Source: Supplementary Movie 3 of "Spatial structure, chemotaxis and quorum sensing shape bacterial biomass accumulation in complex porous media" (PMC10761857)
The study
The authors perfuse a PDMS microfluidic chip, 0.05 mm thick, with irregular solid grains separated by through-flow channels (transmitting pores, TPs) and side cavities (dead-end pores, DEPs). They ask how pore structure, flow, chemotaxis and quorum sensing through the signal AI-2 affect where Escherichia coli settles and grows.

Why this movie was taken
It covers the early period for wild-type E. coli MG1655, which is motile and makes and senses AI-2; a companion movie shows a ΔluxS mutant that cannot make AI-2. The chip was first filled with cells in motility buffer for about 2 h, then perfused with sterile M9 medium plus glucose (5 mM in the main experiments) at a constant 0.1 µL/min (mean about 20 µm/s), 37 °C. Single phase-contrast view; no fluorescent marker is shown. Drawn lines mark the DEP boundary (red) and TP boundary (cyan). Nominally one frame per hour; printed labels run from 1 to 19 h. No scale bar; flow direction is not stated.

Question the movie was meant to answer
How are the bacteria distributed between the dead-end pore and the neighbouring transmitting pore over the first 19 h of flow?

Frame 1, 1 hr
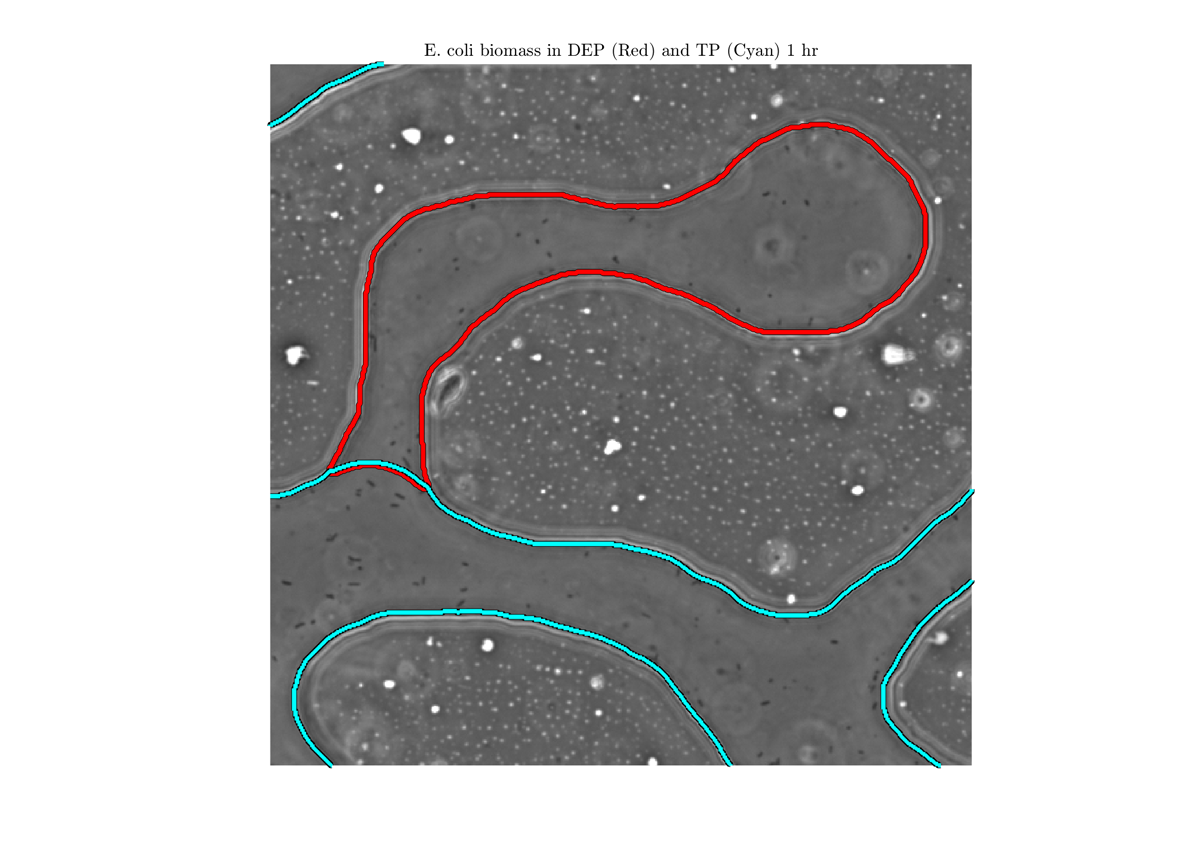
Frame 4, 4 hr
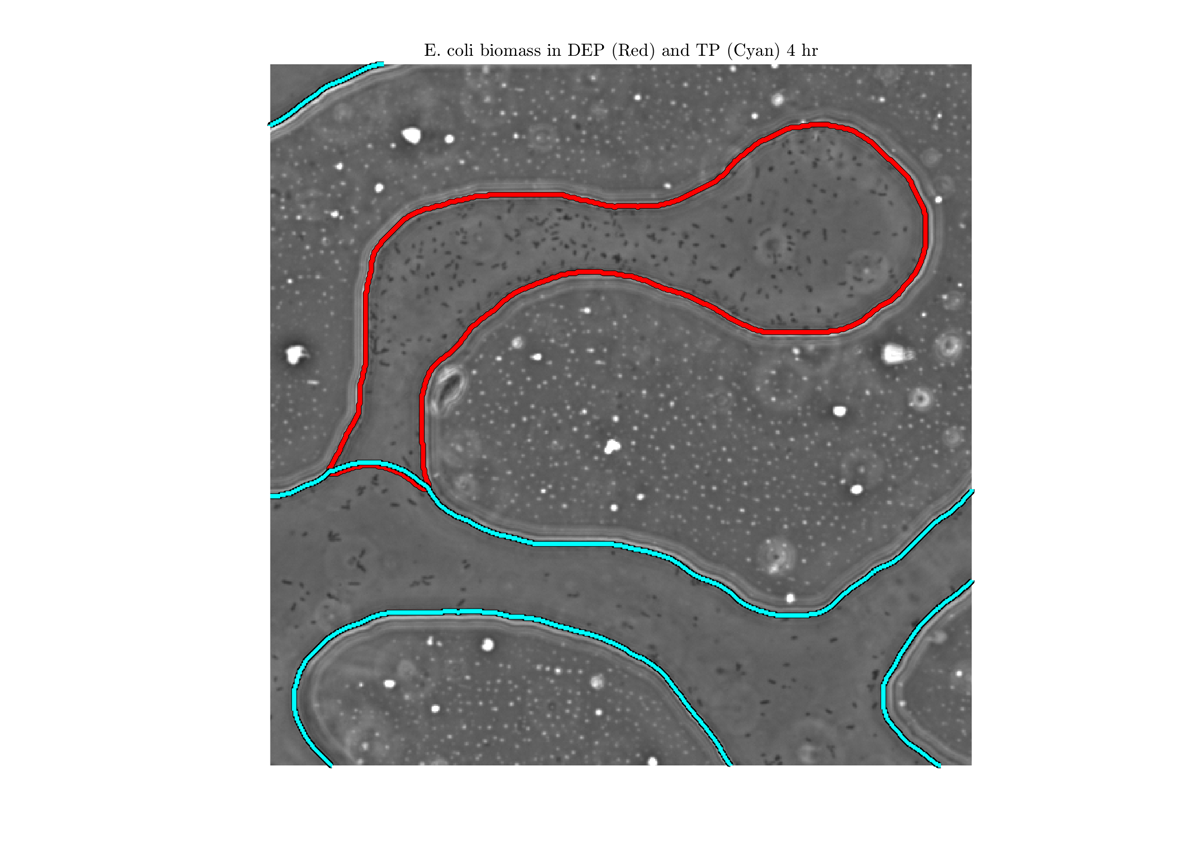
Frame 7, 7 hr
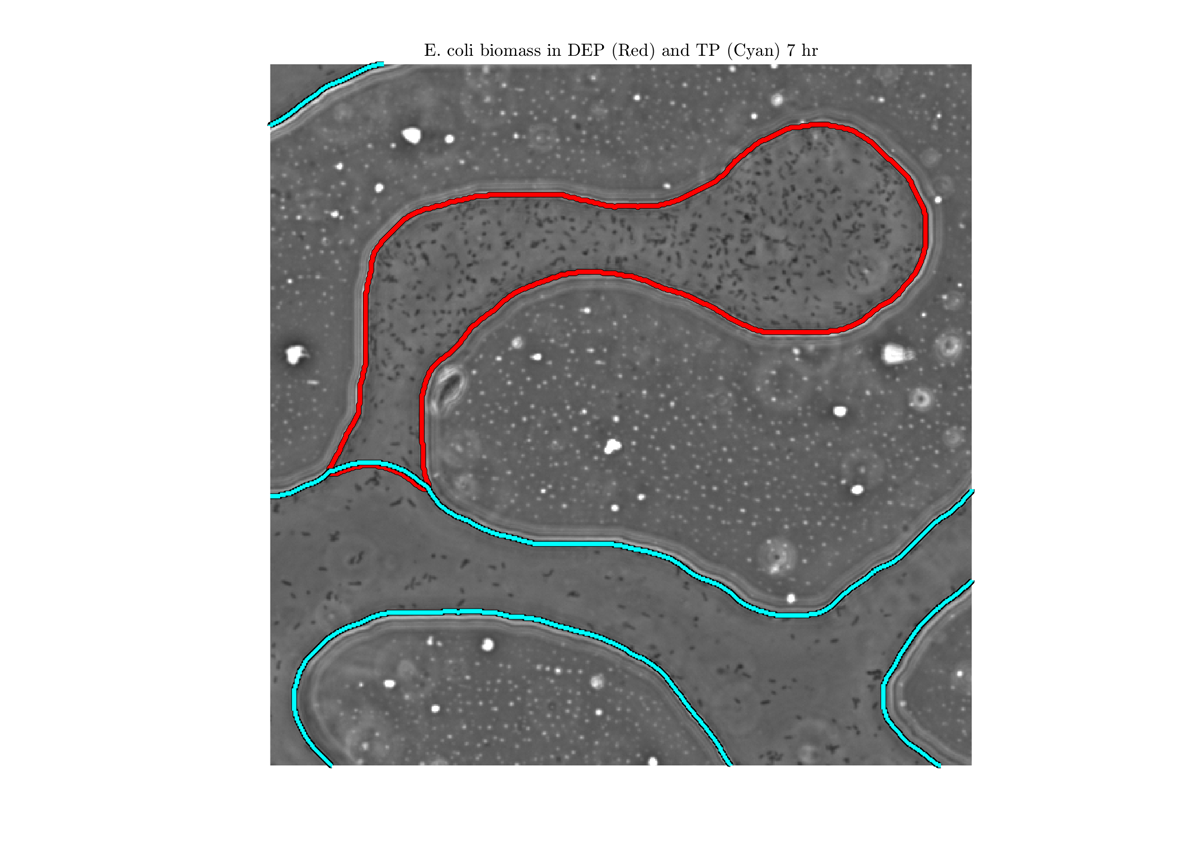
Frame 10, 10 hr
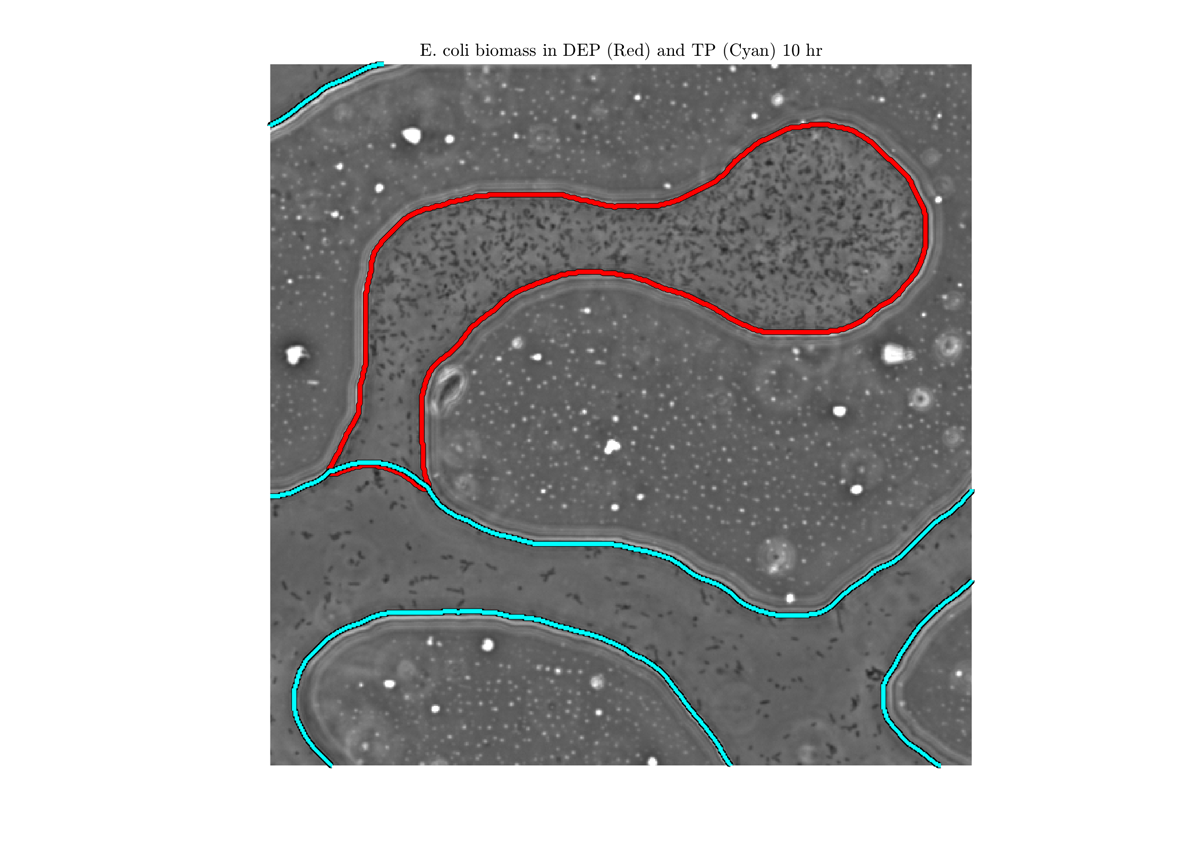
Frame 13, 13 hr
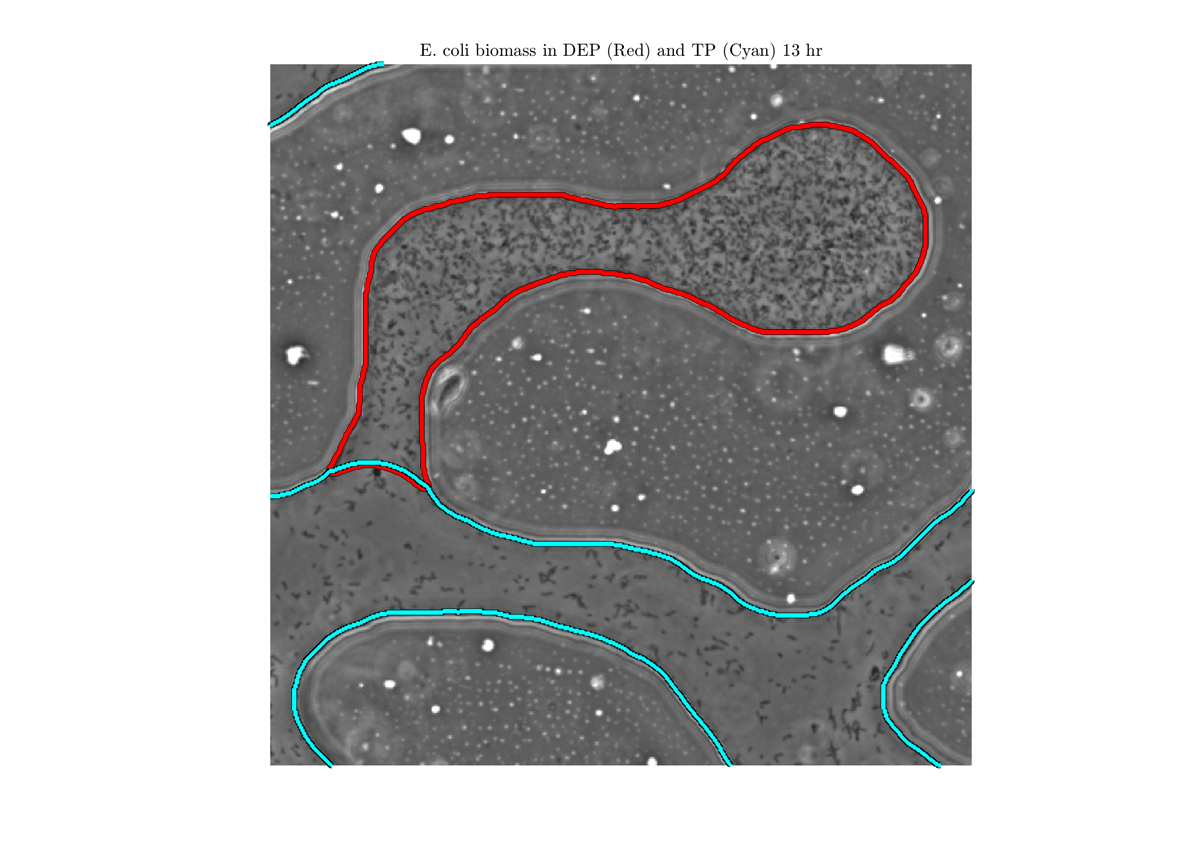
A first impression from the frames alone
The closed end is colonised from the neck inward over hours, far slower than free swimmers should mix. Seen: cells are densest in the inner neck at 3-4 h while the far half of the bulb is nearly empty. The neck side of the bulb thickens at 5 h, and the far wall is reached by 6-7 h. Known: freely swimming E. coli spread diffusively over a few hundred micrometres in minutes, and most dead-end cells are not where they were an hour earlier. Inference: if rod length is taken as a rough internal scale, the pore is only about a hundred cell lengths long. Random swimming should therefore have evened out neck and bulb before the first hourly frame. The hours-long inward shift suggests weak motility early on, repeated attachment and release, or a slowly changing chemotactic balance. For example, attraction outward to glucose or oxygen might dominate first, with inward AI-2 attraction taking over as the signal builds up. Outnumbering by local division alone would be expected only if the cells were poor swimmers.

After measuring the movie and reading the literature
Pore end fills late as many bacteria linger
In one side pore the blind end gains visible bacteria a few hours after its neck, but a third to two thirds of the bacteria are still in the same spot an hour later, and one pore of a mutant that cannot make the signal AI-2 shows the same early pattern with nearly all cells in place, so the lag does not require AI-2 or oddly slow swimming.

The blind pore does fill unevenly. Wild-type density in the bulb is about half that of the inner neck at 2-3 h (0.46±0.09 at 3 h), 0.65 at 5 h and equal by 7 h, at every threshold tried and in dark area. It is a lag, not a moving front: the far half already holds 47 cells at 4 h, and only the 5 h frame shows an edge.

No file shows swimming, so why the lag exists is untested. What can be tested is whether cells stay put. At 3 h, 68 of 131 wild-type cells are matched in place an hour later, and at 4 h 86 of 221; chance correction gives 46% and 30%, and after three hours 33% and 21%. A sizeable minority lingers while the rest turn over. That agrees with the reader's own option of attachment and release, and undercuts the idea that these are all free swimmers.

The mutant is the useful comparison. In one ΔluxS pore of the same shape, 127 of 133 cells are in place an hour after 4 h, and the neck excess is the same, 0.41-0.51 at 2-8 h, evening out only near 13 h, partly through count saturation. Self-made AI-2 is therefore not needed for the early lag in that pore.

Three results count against a pure attachment account. At 3-5 h the transient wild-type cells also lean to the neck (ratio 0.72 against 0.51 for stationary ones, p=0.052). Retention is no higher in the neck than in the bulb at 3-4 h. New cells do not cluster by old ones after 3-4 h, so daughters or recruits move. Growth is nevertheless large enough: the bulb goes from 47 to 219 cells in 5 h, a doubling of about 2.25 h, the same as in the growing ΔluxS bulb.

AI-2 may still act later. At 6-9 h transient wild-type cells are bulb-rich (123 neck, 339 bulb) compared with stationary ones (327, 455), and the wild-type pore evens out about six hours sooner than the mutant. With one pore per strain this is a lead.

The paper shows this pore at 0, 6, 9 and 12 h and plots whole-pore ratios. Its other figures opened concern whole-chip or late biomass, lsrR and oxygen. I found no account of neck-to-bulb timing there or in searches. Attachment with local growth under flow is known, so this is a modest new case.

Frames labelled 18 and 19 h are exact copies of 15 and 16 h.

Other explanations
(a) AI-2 attraction taking over. For: at 6-9 h WT transient cells lean to the bulb (123 neck/339 bulb) more than stationary ones (327/455), Fisher p=7e-8 (pooled frames, the same cell can count more than once); the paper's whole-pore ratio rises over 3-7 h in WT only (Fig 3b). WT evens out at 7 h, ΔluxS at 13 h. Against as cause of the early neck excess: ΔluxS has it. About 20% as main cause of the catching-up; a contribution is likely enough.
(b) Attraction outward to glucose or oxygen first. Against: the outer neck is not densest in WT (17 vs 36 per 10,000 px at 3 h), and ΔluxS cells hold position. But transient WT cells at 3-5 h do lean to the neck (0.72), so it is not excluded. About 10%.
(c) Weak motility. Not excluded by hourly frames. The paper tracked swimming in motility buffer, equal in both strains (S1 text), not at these hours. In Fig 3d motile cells without attractant reach a DEP/TP ratio of about 0.9 over nearly 2 h, so filling from the channel is slower than minutes even for swimmers. About 10%.
(d) Out-of-focus cells or bulb detection bias: detection matches at 7-14 h, so a fixed bias is unlikely; depth untested.
(e) Saturation: not for WT levelling at 7 h (about 60 per 10,000 px against a later 90); partly for ΔluxS (dark-area ratio 0.75 when counts give 0.92).

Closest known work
Nearest: PMC10761857 (source, opened). Same pore; whole-pore enrichment by AI-2 chemotaxis. Left as new: the order within one pore at 2-7 h, its presence in one ΔluxS pore, and hourly retention.
PMC11263347 (opened, passages): attached E. coli under flow; attachment/detachment generally slower than division. Differs: open channel.
PMC5056481 (opened, passages): AI-2 chemotaxis and aggregation; there luxS deletion decreased motility, which could account for the immobile mutant here although the source reports equal speeds.
PMC9250523 (opened, passages): passive particles in dead-end pores.
PMC7275075: abstract listing only; flow sets where swimmers attach on curved surfaces.
Searches showed no paper on this ordering.

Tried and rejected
Rejected on rechecking: that visible WT cells are largely stationary (from 4 h only 30-38% after chance correction), and that stationary cells carry the early gradient (p=0.052; equal retention in neck and bulb).
Also: a check failed for want of a seed. The channel mask in a check leaked over the grains, so its TP figures were dropped; the WT TP boxes in a check hold too few cells. A check counts included wall hits. The test of new cells near old ones is uninformative after about 5 h (chance 75% or more). Movies 1-2 cannot test 3-8 h.

